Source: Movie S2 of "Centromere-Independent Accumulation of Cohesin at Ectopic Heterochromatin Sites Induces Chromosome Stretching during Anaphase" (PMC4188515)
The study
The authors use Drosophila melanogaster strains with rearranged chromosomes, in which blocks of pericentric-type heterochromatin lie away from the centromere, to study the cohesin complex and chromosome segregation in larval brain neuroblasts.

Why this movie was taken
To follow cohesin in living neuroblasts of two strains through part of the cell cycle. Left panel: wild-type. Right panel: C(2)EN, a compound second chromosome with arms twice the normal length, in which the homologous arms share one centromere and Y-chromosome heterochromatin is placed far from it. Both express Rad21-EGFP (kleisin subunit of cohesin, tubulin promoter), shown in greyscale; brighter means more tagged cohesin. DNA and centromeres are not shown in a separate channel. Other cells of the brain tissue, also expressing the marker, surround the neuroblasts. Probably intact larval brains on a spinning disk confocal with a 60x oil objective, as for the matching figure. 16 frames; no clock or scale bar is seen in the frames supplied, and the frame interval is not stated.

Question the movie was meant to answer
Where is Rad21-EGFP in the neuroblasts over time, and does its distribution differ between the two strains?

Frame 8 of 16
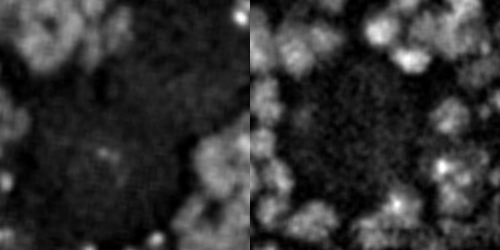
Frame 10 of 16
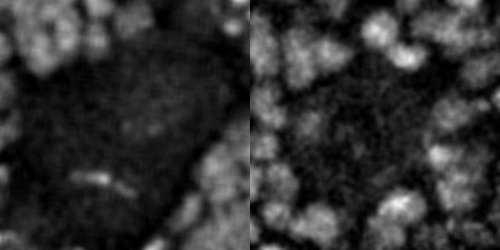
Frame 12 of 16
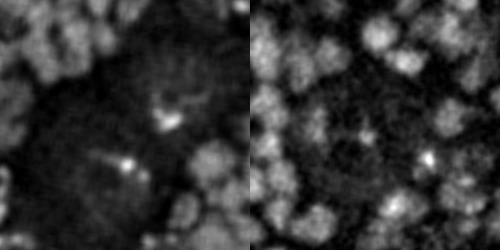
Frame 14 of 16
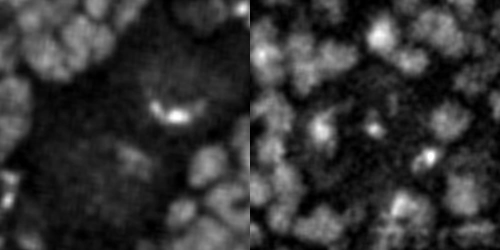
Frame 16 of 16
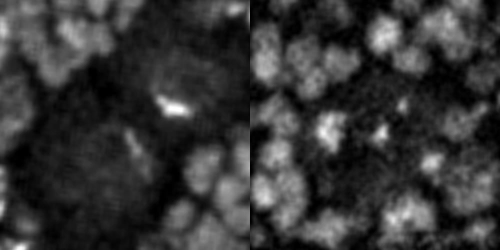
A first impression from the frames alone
After division, C(2)EN cohesin occupies two and then three separated sites, while each wild-type cell gathers into one edge cluster. Frames: the side patch and central focus are resolvable from about frames 10-11, stay at roughly constant spacing and shift together; a third small focus sharpens by frame 16. Each wild-type nucleus ends with one bar or crescent. Established: heterochromatin is enriched for cohesin, and C(2)EN carries Y heterochromatin far from the centromere. Inference: displaced heterochromatin may recruit newly loaded cohesin and stay spatially apart from the pericentric cluster even after division. That would mean ectopic loading is renewed each cycle, not merely protected in mitosis.

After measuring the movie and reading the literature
Moved heterochromatin collects cohesin again after each division
In the one fly brain stem cell filmed with heterochromatin moved far from the centromere, the ring protein cohesin returned after division at two and then three separate places, while the two normal cells beside it each showed one cluster; the source paper already reports this, citing this movie.

Cohesin is removed from chromosomes at anaphase and must be put back for the next cycle. The first reader noticed that in the C(2)EN neuroblast it returns at a side patch, a central focus and later a third focus, while wild-type cells make one cluster.

What cannot be tested comes first. There is one C(2)EN cell, no other movie repeats it, and no DNA, centromere or envelope marker says what each spot is.

The pixels agree with the description. In the one C(2)EN cell a common detector finds two or three separate sites in 6 of 6 late frames, against one site in 10 of 10 frames from the two wild-type cells. The side patch climbs from 66 to 231 grey levels over frames 7-16. The central focus leaves background at frame 11 and then holds 143-209. The third is weak in frames 13-15 (84-94, below the worst background maximum of 102) and clear in frame 16 (154). Patch and centre stay 49-59 px apart with background between them. The wild-type half of frame 16 is a repeat of frame 15.

A caution against the count: wild-type S1 and wapl S3 show a single beaded cluster by eye, yet the detector split it in 2 of 6 and 2 of 2 frames. Fig S4A also shows a beaded wild-type crescent.

The explanation is not new. The paper cites this very movie for 'two additional foci appearing during S-phase'. Fig 2B marks them in what looks like another cell, and Fig S3B shows distal foci in six C(2)EN nuclei. FISH puts the repeats in two interphase foci away from the centromeres, HP1 shows two extra foci and the loader Nipped-B does too. The inference of fresh loading, not just protection, is the paper's argument, helped by MEI-S332 at ectopic sites in only 1 of 30 cells and by enrichment persisting without Wapl. T(2;3)ltX13 gives a mitotic parallel.

Which spot is which in this cell stays open. The early, bright edge patch could be the sister cell's nucleus and the central focus the neuroblast's own cluster (about 30%, inference): patch and third focus lie 73-83 px apart, near the full pre-division nucleus (80 x 101 px), and the central signal begins beside a nucleolus-like void. Against it, no boundary is resolved, and patch brightness in frames 13-15 is like a wild-type cluster. The general conclusion rests on the paper's figures, not on this movie. This is an ordinary confirmation of a published result.

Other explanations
1. The side patch is the small sister cell (ganglion mother cell) nucleus, the centre is the neuroblast's pericentric cluster and only the third focus is ectopic. For: the patch lies at the cell edge, returns first (frames 7-9), is largest and by frame 16 resembles neighbouring small cells (summed signal 82k, above the wild-type clusters at up to 57k); void beside the centre; large patch-third distance. Against: no boundary is resolved between them, and the patch's summed signal in frames 13-15 (52-54k) is like the upper wild-type cluster (42-57k). About 30%; still compatible with ectopic loading. 
2. One beaded cluster seen as several: about 5%. Beading does split control clusters in S1 and S3, but the 49-59 px gap at background level is larger than the 0-23 px bead spread in this movie's wild-type cells. 
3. Noise: excluded for patch and centre, and for the third focus in frame 16; not excluded in any single one of frames 13-15. 
4. Protection through mitosis instead of reloading: unlikely. Signal falls to background in frames 5-6, and the paper finds MEI-S332 at ectopic sites in only 1 of 30 cells.

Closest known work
PMC4188515 (source, opened): same strain, marker, movie, extra foci and interpretation. Nothing of the finding is left as new; only the unclear identity of the side patch in this cell is not discussed there. PMC2662427 (opened): human HP1 proteins do not drive pericentromeric cohesin enrichment; same general question, different organism, no displaced blocks. PMC490027 (search abstract only): the yeast kinetochore enhances pericentric cohesin, also at ectopic centromeres; a contrasting mechanism. PMC5957525 and PMC6382350 (search abstracts only): satellite clustering into chromocenters; context only.

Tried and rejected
A broad peak detector over the whole cell picked up neighbouring cells, so seeded tracking with a cohesin-free null was used. Outlining the nucleus from faint nucleoplasm gave no closed boundary. Red-channel segmentation of nuclear size in S1 returned mostly small neighbours and was not used. Integrated intensity did not separate the sister-cell reading from the pericentric-cluster reading. A common site counter separated the strains in this movie but also split control clusters in S1 and S3, so it is not used as a strain-specific test.

